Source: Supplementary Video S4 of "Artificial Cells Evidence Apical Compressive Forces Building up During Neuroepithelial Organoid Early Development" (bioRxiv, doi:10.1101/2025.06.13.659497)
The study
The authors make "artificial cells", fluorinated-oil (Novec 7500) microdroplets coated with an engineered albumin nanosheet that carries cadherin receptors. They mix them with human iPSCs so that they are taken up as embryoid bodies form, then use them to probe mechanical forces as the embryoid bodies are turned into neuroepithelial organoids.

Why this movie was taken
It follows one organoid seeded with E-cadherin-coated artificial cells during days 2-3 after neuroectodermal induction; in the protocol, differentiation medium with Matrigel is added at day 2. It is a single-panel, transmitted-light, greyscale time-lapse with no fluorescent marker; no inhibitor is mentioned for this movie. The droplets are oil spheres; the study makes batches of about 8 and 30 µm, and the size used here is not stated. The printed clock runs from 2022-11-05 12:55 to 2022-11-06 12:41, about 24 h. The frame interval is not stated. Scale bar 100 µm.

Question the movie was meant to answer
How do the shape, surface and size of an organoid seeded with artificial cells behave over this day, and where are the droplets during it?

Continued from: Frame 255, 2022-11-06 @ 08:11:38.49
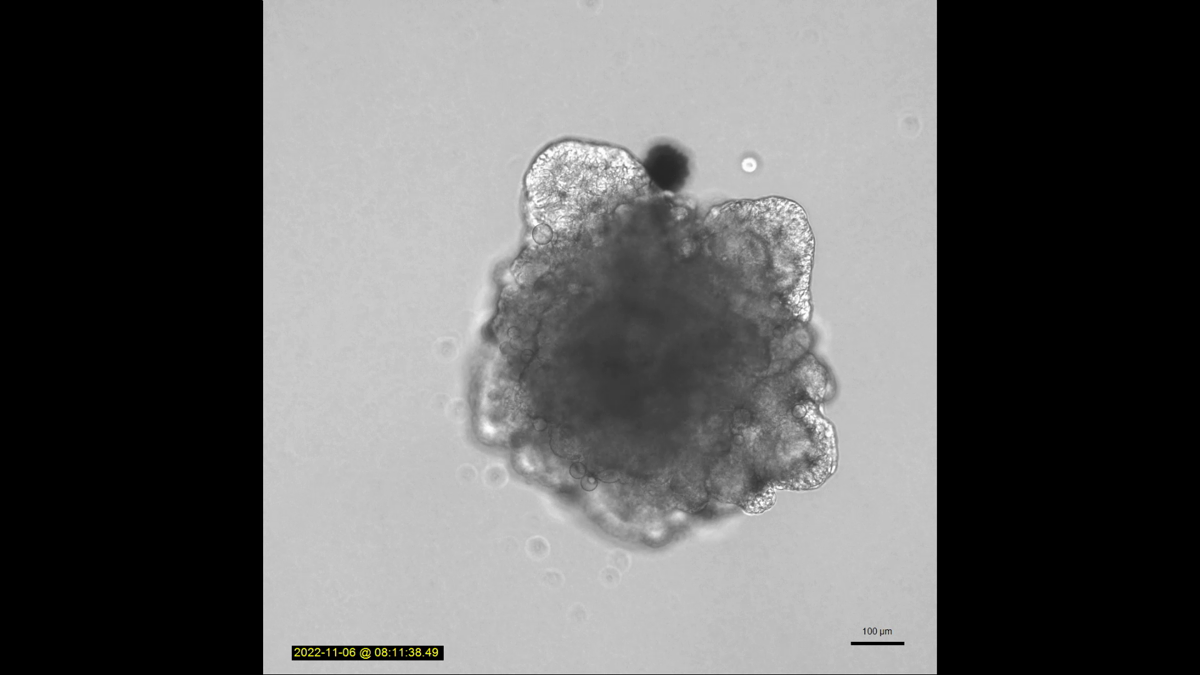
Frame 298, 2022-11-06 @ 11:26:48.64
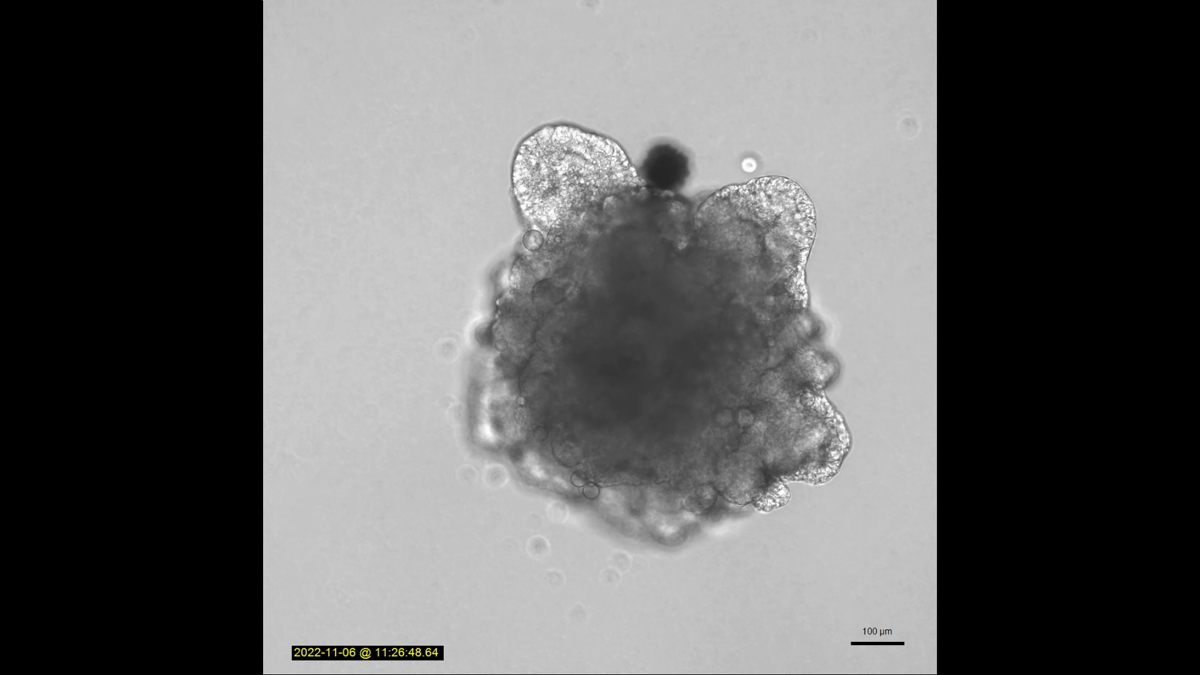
The organoid is still growing outward, now mainly by doming its established lobes: its width rises from about 700 to 730 µm and its span through the first lobe reaches about 805 µm. Both large lobes rise steadily by 30-40 µm while the blurred opposite flank barely moves, so drift alone cannot explain it. The first lobe becomes rounder above a notched base, and the second pulls up beside a deeper cleft. Epithelium expanding faster than its attachment to the core would probably bulge this way. The lower lobe also extends about 25 µm, mostly before 09:41.

The first lobe's base droplet shifts about 20 µm sideways and slightly toward the core, so the tip gains about 40 µm over it. A small droplet also sits at the lower lobe's cleft. Cells may be losing E-cadherin, as neural differentiation often entails, weakening their grip on droplets, but this is untested here. Visible droplets look round.

The second lobe's inner contours persist through most of the interval, making a real fold or inner tissue boundary likelier, though no lumen is established.

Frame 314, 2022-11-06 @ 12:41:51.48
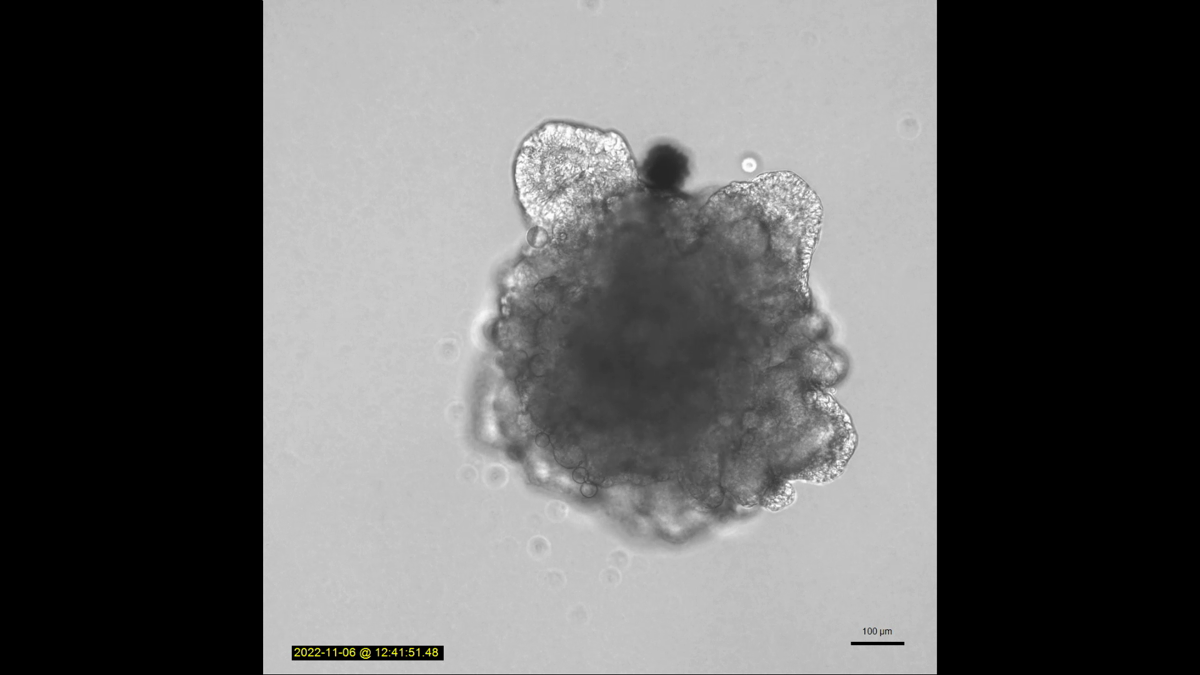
The organoid's growth slows over this last 75 minutes, and most of its movement is a small shared shift. Its width stays near 730 µm and its span through the first lobe near 805 µm, and its projected area gains less than 1%. The second lobe and the lower lobes move about 10-15 µm sideways, but the opposite flank follows by several micrometres, so little of this is clearly new outgrowth. The first lobe changes shape late, from a smooth dome to a flatter top with a blunt shoulder facing the clump. Uneven epithelial tension or the start of a fold could do this, as could slight rotation; contact with the clump is also possible. Inside it, a darker contour now runs roughly parallel to the margin, as the inner face of an epithelial wall would, though a focus change could also reveal it.

The first lobe's base droplet moves about 10 µm with the body and remains at the base. Other visible droplets still look round, mainly near the periphery, while the one at the lower lobe's cleft blurs from view.

Over the day, a near-circular body of about 600 µm became a larger, lobed organoid, its projected area up by about 30%. Its lobes largely outgrew the visible peripheral droplets, although the dark core could hide others. Fine lines across the rims support columnar epithelium, but lumens remain unproven.

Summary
Adhesion and cortical tension round up an iPSC aggregate. As neuroectoderm forms, cells normally polarise into epithelium, helped by Matrigel; in another protocol laminin alone did not reproduce Matrigel's budding (PMC10646563). The E-cadherin-coated oil droplets are passive partners that report tissue movement. At 12:55 on 5 November the body was nearly circular and about 600 µm across. By 14:55 a lobe bulged out, and by 17:55 buds had emerged at several points. By about 20:00 tissue had closed over surface droplets on one flank. Overnight the lobes broadened, clefts separated them, and fine lines perpendicular to their rims suggested columnar, probably neuroepithelial, cells. A second large lobe stood out by 03:26. From 05:11 to 11:26 the lobes domed outward, then growth slowed. By 12:41 the organoid was about 730 µm wide and 805 µm through the first lobe, with about 30% more projected area. Cell rearrangement, division and matrix adhesion probably drove this together, but none was measured. The body also drifted and turned slightly, so only advance relative to droplets or the opposite flank shows real outgrowth.

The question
The movie answers this partly. Shape, surface and size are clear: a round body studded with droplet-sized bumps (12:55) budded (17:55), became lobed (00:11) and ended larger, with smooth-rimmed lobes and deep clefts (08:11, 12:41). Droplet position is only partly answered. Most visible droplets stayed near the periphery, then at lobe bases and along the core's border as the margins outgrew them; the first lobe's base droplet shows this best (08:11, 12:41). A few appeared inside lobes. The opaque core may hide others, surface and embedded droplets are hard to separate, and focus changed. Visible droplets looked round, apart from a brief flattening of one that overlying tissue could mimic; small distortions would be missed. The study's movie of an unseeded organoid at this stage (Video S1) also grew, from about 770 to 990 µm, but stayed nearly round with small buds. It is one larger organoid filmed on another date, so whether droplets caused the deeper lobes or smaller growth here cannot be told.

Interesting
1. The margins outgrow E-cadherin droplets. New epithelium may be losing E-cadherin and its grip on them, as neural cells switch to N-cadherin (PMC6857587), or simply expanding beyond fixed droplets. The relative movement is fairly certain for the first lobe; the cause is a guess. Compare N-cadherin-coated and uncoated droplets, with E- and N-cadherin staining over time.

2. Neighbouring buds have different fates: one lower lobe grew while another stayed near 60 µm for hours. Local matrix contact, tension or division could decide this. The difference is fairly certain, though tilt affects size. Light-sheet imaging with labelled matrix, myosin and nuclei would test it, as would myosin inhibition.

3. Blurred spheres collect on the dish beyond the droplet-poor lower flank. Several appeared one by one between about 19:00 and 04:00 on ground that had been clear, then stayed put. Drift uncovering them cannot explain those; droplets shed by remodelling tissue, or loose ones settling, could. I am confident they arrived but unsure from where. Fluorescent coats and three-dimensional tracking, after washing away free droplets, would distinguish these.

